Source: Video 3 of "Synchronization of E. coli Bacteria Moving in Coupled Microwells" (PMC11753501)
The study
The authors let E. coli swim over arrays of tiny cavities moulded in PDMS (a transparent silicone), film single cells that enter them, and study how confinement and connections between cavities affect swimming. The strain is delta CheA, called "smooth sailing" by the authors.

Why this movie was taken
Most of the study uses circular cavities; this movie tests a different cavity shape. It shows a single E. coli cell in a rectangular cavity of 6 x 9 µm. Parts of neighbouring cavities are visible at the edges of the frame. There is one panel and no fluorescent marker: the greyscale image is transmitted light (called phase contrast in the main text, bright-field in the methods), through a 100x oil objective at 30 °C. The cavities in the study are about 2.5 µm deep. Recordings typically used one frame every 0.23 s for about 2 min, but timing is not given for this movie and no clock is printed; many frames in the file are repeats. Scale bar 2 µm.

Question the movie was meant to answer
How does a single E. coli cell move over time inside a rectangular cavity?

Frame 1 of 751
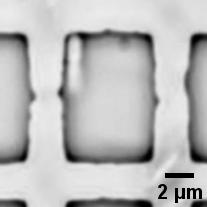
A single *E. coli* cell is confined in a rectangular chamber about one and a half body lengths wide and just over two long. *E. coli* swims by rotating several helical flagella, driven by motors in its envelope. When the motors turn counterclockwise the filaments bundle and push the cell forward, and clockwise turning breaks up the bundle and causes a tumble. Clockwise switching requires phosphorylated CheY, made by the kinase CheA. Without CheA, this mutant's motors should turn almost only counterclockwise, so it runs smoothly with essentially no tumbles. Any sharp reorientation would then probably come from the walls, corners or rotational diffusion rather than chemotaxis signalling. The movie tests how such a swimmer copes with straight walls and right-angle corners.

Here the cell lies flat along one long wall, with one pole tucked into a corner and the other near mid-wall. It is about 4 µm long and just under 1 µm wide, so it cannot stand upright in a cavity about 2.5 µm deep. Wall alignment is typical of pushing rods, which steric contact and hydrodynamic forces hold against surfaces. The flagella are too thin to see, so one frame cannot show which pole leads, or whether the cell is swimming, stalled in the corner or stuck.

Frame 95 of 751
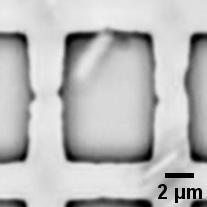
The cell swims freely and circles the chamber wall clockwise as imaged, completing about five laps. It leaves its first corner along the short wall, runs down the far long wall, crosses the other short wall and returns up the first long wall, again and again. Thrust presses the rod against each wall and contact torque aligns it, as expected of a smooth swimmer, and at each corner the leading pole slides onto the next wall while the rear swings round. These turns need no tumble. The sharper, brighter pole usually goes first.

On the first lap the cell holds for about four recordings in the corner diagonally opposite its start, leading pole against the short wall, then tilts and slips free. Later passes there are quicker, so the corner slows the cell without trapping it for good. If recordings are 0.23 s apart, the cell averages roughly 10 µm/s including this hold.

On the short walls the trailing half is often fainter, so the rod is probably tilted in depth. Now it bridges its first corner obliquely, leading pole on the short wall and rear free of the long wall.

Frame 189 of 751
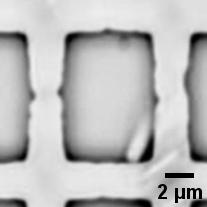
The cell keeps circling the perimeter clockwise as imaged, covering about four and a half laps with no reversal. Wall contact steers it: the leading pole slides from one wall onto the next and the rear swings after it. Steady thrust from counterclockwise motors would produce this without tumbles.

The rod does not always wait for the corner. On one early lap its front turns inward while it is still midway along the long wall, and it crosses directly to the middle of the short wall. The turn is in the same clockwise sense as the laps, so the cell probably curves by itself as well as being deflected. In other work *E. coli* swims clockwise near a solid surface seen from above (PMC13078776), because body and flagellar bundle counter-rotate; the floor or ceiling could do the same here.

The cell pauses for two or three recordings in the corner diagonally opposite its start, then slips out, so lingering there recurs. Now it bridges that corner, leading pole already on the short wall and the blurred rear still along the long wall.

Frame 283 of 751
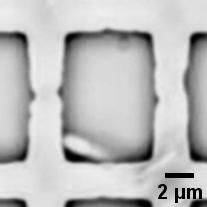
The cell keeps circling clockwise as imaged, covering about five laps with no reversal. At the corner diagonally opposite its start the angle of the rod varies from steep to shallow because these are different laps, caught at different moments of the same turn. The sharper pole is in front on most clear views and the blurred half follows, so the same pole probably keeps leading with the rear tilted out of focus, as motors locked in counterclockwise rotation would maintain.

The turns are not all alike. Once the cell leaves the long wall well before its end and strikes the middle of the short wall, with its rear standing almost 2 µm into the open space. On another lap it does the opposite: its pole jams at the far end of that short wall and stays for about four recordings, until the rear swings and the pole slips up the long wall. Approach angle probably decides which happens, since an oblique pole can slide while an end-on pole has its thrust opposed.

Now it bridges that same corner again, leading pole on the long wall and rear on the short wall.

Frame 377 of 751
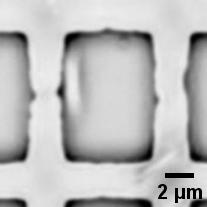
The cell keeps circling clockwise as imaged, covering a little over four laps with no reversal and no tumble needed. Several short holds slow it, each of two or three recordings, at the two corners that end the same short wall.

Between holds it sometimes cuts a corner. Once its front turns inward midway along a long wall, the rear still near that wall, and it reaches the short wall far past the corner. Since the front turned before touching the next wall, the cell's own curved swimming probably contributes, in the same clockwise sense that *E. coli* shows near solid surfaces in other work (PMC13078776). The sharper half usually leads.

Along the walls the cell shows two lobes of about 2 µm meeting at a midcell notch, so it is probably preparing to divide. The notch is easier to see here than on earlier laps in the same place, but slow focus drift could also bring it out. The sharp-versus-blurred halves I attributed to tilt alone may partly reflect this constriction. No separation is visible; both halves travel together.

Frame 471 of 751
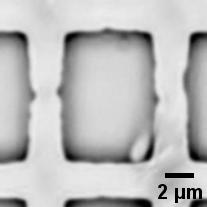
The cell keeps circling clockwise as imaged, covering about four and a half laps with no reversal. The sharper half leads at most clear sightings, as expected if motors locked in counterclockwise rotation keep one pole in front. It pauses again for about three recordings in the corner diagonally opposite its start, leading pole against the short wall, before slipping on.

Twice it leaves a wall early. On one lap the front turns inward along the long wall and meets the short wall near its middle; on another it stands clear of the opposite long wall, crosses obliquely and reaches the short wall almost at its far corner. Both turns are clockwise, supporting self-curved swimming alongside deflection by the walls.

The midcell notch recurs on both short walls and on the long wall, supporting a real division constriction. Now only about 2 µm of the cell is distinct as it turns the corner, too short for tilt alone in a 2.5 µm-deep cavity. The rear half is probably out of focus or masked by the wall's contrast; no separated daughter is visible, so division cannot be inferred.

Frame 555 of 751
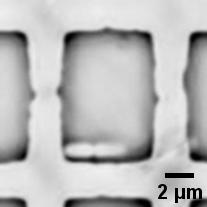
The cell once leaves the wall and crosses the middle of the chamber, then returns to its clockwise wall circling. It has just put its leading pole on the short wall beside its first corner; at the next recording it lies blurred in open space, well away from every wall, and then it bridges the diagonally opposite corner. It has skipped a short wall and a corner, turning clockwise by about 115° on the way. Its changed appearance suggests a different depth, so it probably slid off along the floor or ceiling, where *E. coli* curves clockwise in other work (PMC13078776). A tumble cannot be excluded, but the same sense of rotation and the quick return argue for a curved run.

On reaching the next corner it jams for about five recordings, its rear swinging, before slipping free. Otherwise it laps the walls, about four times in all, sharper pole ahead.

The midcell notch is plain in the corner at the end of the short wall and faint or absent in several other poses. A real septum encircles the cell, so focus and the wall probably affect its visibility; I cannot say whether constriction is deepening.

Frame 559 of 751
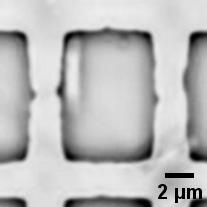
The cell rounds a corner from the short wall onto the adjoining long wall, moving clockwise as imaged. It starts with its sharper pole in the corner. The rod next bridges the corner obliquely, one pole about 2 µm up the long wall and the other still on the short wall, and then lies along the long wall near the next corner. The sharper pole leads.

Steady flagellar thrust would press the leading pole onto the new wall while contact torque swings the rear round, needing no tumble. The cell advances much farther in the second step, about 5 µm against less than 2 µm, so the turn costs it speed and the straight wall lets it run. The corner is one where it has jammed before, yet it now passes at once.

The midcell notch disappears again as the rod leaves the corner, so division progress remains unresolved.

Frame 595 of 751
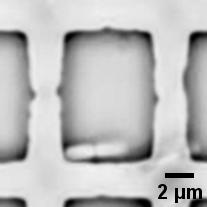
The cell keeps circling the perimeter clockwise as imaged, covering about one and three-quarter laps. It runs up one long wall, along the short wall, down the other long wall and across the far short wall, then repeats the corners to reach that far wall again. At each clear sighting the sharper pole points ahead, already in the corner or on the next wall. This supports one persistent leading pole, as expected from motors locked in counterclockwise rotation.

A 4 µm rod cannot follow a right angle, so it bridges each corner until contact torque probably swings its rear round. Every wall therefore turns it the same way, which could preserve the handedness without tumbles.

The blurred half trails, so the rear is probably tilted out of focus. The midcell notch reappears on both short walls, supporting a division site, with no visible separation.

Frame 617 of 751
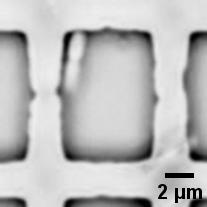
The cell stalls with its leading pole wedged in the corner, then breaks free and continues clockwise. It stays on the short wall for about ten recordings, its centre moving 0.2 µm or less each time, while its rear swings toward and away from the wall, alternately sharp and blurred. This is its longest hold so far, roughly 2 s if recordings are 0.23 s apart.

The motors are probably still turning: thrust jams the pole into the corner while the body counter-rotates against the flagellar bundle, so a tilted or slightly bent rod wobbles. The sampling is too sparse to measure a roll rate. Jammed smooth swimmers in other work can escape by rolling the bundle to the other end and backing out (PMC7326100), but here the same sharper pole leaves first. One of the wobbles, or rotational diffusion, probably let that pole slip up the long wall, and the cell then runs to the next corner.

This corner has held the cell briefly before, so it both redirects and occasionally traps. The midcell notch persists through these poses, favouring a true constriction, though the halves remain joined.

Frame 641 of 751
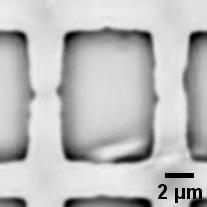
The cell keeps patrolling the walls clockwise as imaged, covering roughly two-thirds of a lap, with a pause partway. From the long wall it turns onto the short wall and holds there for about six recordings with its sharper pole pressed into the next corner. That pole then slides onto the far long wall while the rear still lags on the short wall. The cell runs down to the following corner, is held there only a moment, and now bridges it, leading pole already on the other short wall.

This pause is at the corner diagonally opposite the preceding stall, where the cell has rarely been held before. Any corner can therefore stop it, though most of its holds have been at the two ends of the other short wall. Thrust from counterclockwise motors probably jams the pole until a small rear swing lets it slip along the new wall; no tumble is needed.

The midcell notch is sharp during the pause and persists as the cell pivots, where the halves may be slightly kinked, as a partly constricted cell might be. They still travel as one.

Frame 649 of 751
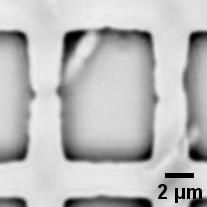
The cell carries on clockwise as imaged, covering nearly half a lap by the shortest route. It crosses the short wall, bridges the next corner with its leading pole already on the long wall, and then bridges the following corner with that pole on the other short wall. The same sharper pole stays in front, as expected if counterclockwise motor rotation keeps pushing without tumbles.

The first of these corners is where the cell earlier stalled, yet it now passes without a comparable hold. Trapping there is therefore not inevitable; it probably depends on the rod's angle and tilt on entry, since an oblique pole can slide onto the new wall instead of jamming.

At that corner only the front 2 µm is distinct, but nearly the whole rod reappears at the next, with a faint midcell notch. This supports a rear hidden by tilt or wall contrast, with the halves still joined.

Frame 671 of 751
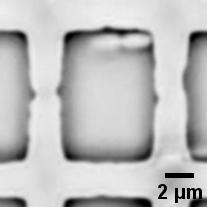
The cell completes an uninterrupted clockwise lap, as imaged, and slightly more. From its oblique start it reaches the end of the adjoining short wall, rounds the remaining corners in turn, runs along the long wall past its starting corner and comes back to almost the same pose on that short wall. The sharper pole leads throughout, as expected if counterclockwise motor rotation keeps pushing without tumbles.

Neither corner where it paused on the last two stalls holds it for long now, so trapping is occasional. Its smallest advance, about 0.4 µm, comes as the leading pole meets the corner at the end of the short wall, and its largest, over 4 µm, along the long walls: the corner opposes thrust and the straight wall does not. A full lap takes its centre roughly 21 µm. If recordings are at the study's usual 0.23 s, it swims at about 10 µm/s, plausible for *E. coli*, but timing here is unconfirmed.

The midcell notch is clear in the corners and faint when the cell bridges them or runs mid-wall, with both halves still joined.

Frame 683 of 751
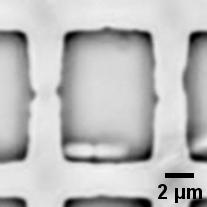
The cell keeps circling clockwise as imaged, covering about half a lap, but one corner slows it. It swings off the short wall and runs along the long wall, then its leading pole meets the next short wall and advances little while the rod tilts slightly. The pole then slides onto that wall, and the cell runs on to the following corner.

A rod arriving nearly end-on has most of its thrust opposed by the wall. The slight tilt probably lets that thrust push the pole sideways, so smooth swimming resumes without a tumble. This brief hold is in the corner diagonally opposite the cell's starting one, where it has paused repeatedly since its first lap, so it fits an established weak spot on the route.

Midway along the long wall the whole rod stands slightly off the wall and loses its midcell notch, so it has probably shifted in depth. The notch returns by the corner and is clear at the end, which fits a lasting constriction seen only in focus.

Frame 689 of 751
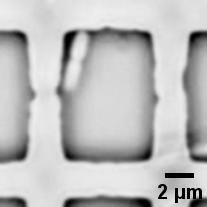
The cell keeps circling clockwise as imaged, through one corner and into the next, covering about a third of a lap. Its leading pole is already in the corner where it stalled earlier, but this time the pole slips onto the long wall while the rear swings off the short wall. The rod then aligns, runs along the wall and meets the far short wall at a shallow angle, its rear still on the long wall. Steady counterclockwise motor rotation would supply the thrust, with wall contact doing the turning. The centre moves only about 1 µm during the pivot and nearly 4 µm at the next recording, along the straight wall, so turning costs the cell speed.

The midcell notch is lost on the long wall, where the rear blurs, and is clear across the last corner. This reverses the pattern I described earlier, so its visibility probably follows depth and tilt rather than wall position. The halves remain joined.

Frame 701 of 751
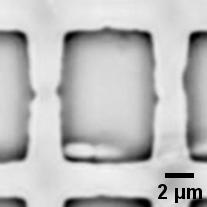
The cell keeps circling clockwise as imaged, covering about 0.7 of a lap with no stall. It never lies flush along the first short wall: its leading pole touches that wall while the rear hangs in open space, then already meets the next long wall before the rear catches up. A 4 µm rod on a roughly 6 µm wall has little room to align before the next corner turns it. It then runs down the long wall, rounds another corner and lines up along the other short wall, sharper pole ahead. Steady counterclockwise motor rotation probably supplies thrust throughout, with wall contact doing the turning.

The largest step, about 3.5 µm, is along the long wall, so corners probably cost speed. If these steps are 0.23 s apart, the cell swims at roughly 11 µm/s, close to its speed on earlier free laps.

The midcell notch vanishes midway and is clear at the end, the halves still joined.

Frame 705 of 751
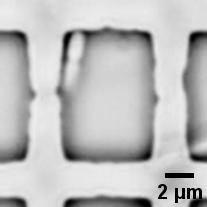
The cell keeps circling clockwise as imaged, rounding one corner and running the length of the long wall, nearly a third of a lap. Its leading pole starts in the corner and is next seen pressed against the middle of the long wall, with the rear about 1 µm off it. It then reaches the far short wall. By then the rod has passed parallel and its front angles away from the long wall, so it is already turning. Deflection by the short wall probably does this, though curved swimming could help. Steady thrust needs no tumble.

Its centre advances under 3 µm through the pivot and about 4 µm along the wall, consistent with corners costing speed.

Mid-wall, the leading end is blurred and the rear sharper, the reverse of the usual pattern, so sharpness follows a changing tilt and cannot identify the leading pole alone. The midcell notch disappears there and returns at the corner, the halves still joined.

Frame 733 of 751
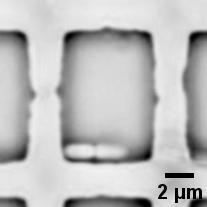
The cell keeps circling clockwise as imaged, covering about 1.7 laps with no stall. On successive passes it returns to nearly the same places at the same corners. These returns are about eight recordings apart, which suggests a regular orbit; at the study's usual 0.23 s that is a lap in a little under 2 s, or about 11 µm/s, though the timing here is unconfirmed. Steady counterclockwise motor rotation probably supplies the thrust, while the walls steer.

The details vary between laps. On the first pass the front angles off both the short and the following long wall, already turning; on the second the rod lies nearly flush with each. Small differences in approach angle or tilt probably cause this, without changing the route. The sharper pole again leads at these corners.

Midway along the opposite long wall the rod blurs and loses its midcell notch, as on the previous lap, so it may shift in depth there repeatedly. The notch is crisp between two 2 µm lobes at the end, favouring a real division constriction, with the halves still joined.

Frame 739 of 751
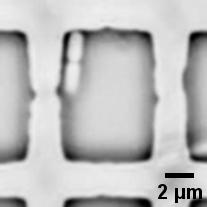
The cell keeps circling clockwise as imaged, turning one corner and running the long wall to the next, over a quarter of a lap. It starts in the corner where it once stalled, and at first its centre barely moves. The leading pole slides a little up the long wall, tilting the rod about 10-15°, while the rear half fades, probably by tipping in depth. The rod then bridges the corner and reaches the far short wall. This looks like a brief version of the earlier stall, lasting two recordings: a nearly end-on wall opposes thrust until a small tilt lets the pole slip, with no tumble needed.

At the end the front already angles slightly off the long wall, so the next turn is starting.

The midcell notch vanishes as the rod bridges the corner and returns crisp between two equal lobes, still joined, which favours a real constriction seen only in some poses.

A bright rounded end remains in a corner of the neighbouring cavity, where it has been visible on and off over many laps; it is probably another cell held in that corner.

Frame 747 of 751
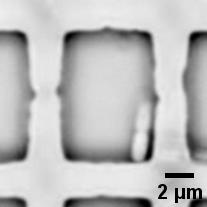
The cell keeps circling clockwise as imaged, covering about half a lap without a stall. It swings off the long wall, and its leading pole reaches the middle of the short wall, then the far long wall, with the rear still lagging behind each time. It then runs down that wall into the next corner, where its front already angles inward. Steady counterclockwise motor rotation probably supplies thrust throughout, with wall contact doing the turning. The corner of its earlier second pause now passes freely, so trapping there is occasional.

The centre advances about 1.6 µm in the first pivot and 3.6 µm in the last run, again consistent with corners costing speed. If these are consecutive recordings 0.23 s apart, it averages about 11 µm/s, matching the earlier rough estimate.

The rod blurs and loses its midcell notch along the long wall, then regains it at the corner, halves joined, so depth or tilt probably changes again. The neighbouring cavity's bright end shifts and fades, supporting a second, moving cell.

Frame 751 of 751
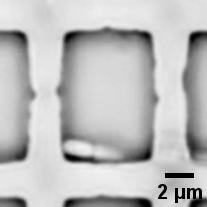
The cell makes one more clockwise corner turn, as imaged, without a stall, and is still patrolling the walls when the movie ends. Its leading pole slides along the short wall while the rear swings off the long wall; it then crosses that wall, and its pole reaches the next long wall with the front already angled inward. The rod turns about 95° while its centre advances roughly 3.5 µm, a right-angle turn within one body length. Steady counterclockwise motor rotation probably supplies the thrust and wall contact the torque, so no tumble is needed.

Over the whole movie this smooth swimmer has gone round the rectangle nearly 37 times, always clockwise, with corner holds but no reversal. One crossing of the open middle and a few early turns off the long walls are its only departures from the edge.

The midcell notch fades as the cell bridges the corner and returns between two equal lobes. The cell is probably preparing to divide, but its halves remain joined at the end.

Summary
E. coli* swims by rotating a bundle of helical flagella. Without CheA, its motors should turn almost only counterclockwise, so it should rarely tumble. The flagella and motor direction are not visible here, so their role is inferred. The cell, about 4 µm long, starts along a long wall (frame 1) and circles the rectangle clockwise as imaged from the first frames to the last (751), nearly 37 laps with no reversal. At each corner the leading pole slides onto the next wall while the rear swings round, probably through thrust and contact torque. The cell holds at corners for a few recordings at a time (for example frames 13–19, 239–245 and 487–495); the longest stall, about ten recordings, is at frames 595–613, followed by one of six at 621–631. At frame 483 it leaves the wall and crosses the open middle, still turning clockwise, then rejoins the edge. Real time is unconfirmed; if recordings are 0.23 s apart, a typical lap takes about 2.3 s, and the cell averages about 9 µm/s including holds and about 11 µm/s on free laps.

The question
The cell swims persistently around the rectangle's edge, following straight walls and bridging corners rather than exploring the centre. The movie answers this well for the route and direction, which stay the same throughout, but not for absolute timing. Motion is stop-and-go: the cell takes steps of up to about 5 µm along the long walls and its smallest ones in the corners. Most slow steps are at the two corners ending one short wall, yet it also passes these freely, so corners usually redirect the cell without trapping it. One cell cannot show whether this behaviour is typical. In the study's movie of an 8 µm circular cavity a single cell also circles clockwise, for about 11 laps, so edge-following and its direction do not need corners.

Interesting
1. All laps run clockwise. Corners could preserve an initial direction, but the front sometimes turns inward before reaching the next wall (frames 103, 309 and 437), and the cell curves clockwise even across the open middle (483). Near solid surfaces *E. coli* swims clockwise seen from above in other work (PMC13078776), and the cells I checked in three of the study's circular-cavity movies also go clockwise. A bias from floor or ceiling is therefore likely; confidence is moderate. Scoring many cells with known image orientation and depth, with altered floor and ceiling surfaces, would test it, and three-dimensional tracking could show whether blurring along the long walls is a change in depth.

2. The cell sometimes stalls at a corner yet passes the same corner freely on other laps. Entry angle and tilt may decide whether thrust jams or slides the pole; confidence is moderate. Jammed smooth swimmers can reverse without motor switching in other work (PMC7326100), but this cell always leaves with the same direction of travel. Faster imaging with labelled flagella, in cavities with sharp and rounded corners, would test this.

3. A midcell notch separates two lobes of about 2 µm (clear in 701 and 751). The cell is probably preparing to divide, although the notch fades with pose and no separation occurs. I am fairly confident it is a constriction. It is easier to see on later laps, but the focus drifts slowly over the movie, so this does not show that it deepens. Membrane dye or labelled FtsZ, with longer filming, would test this, and comparing cells of different lengths would show whether length affects cornering.

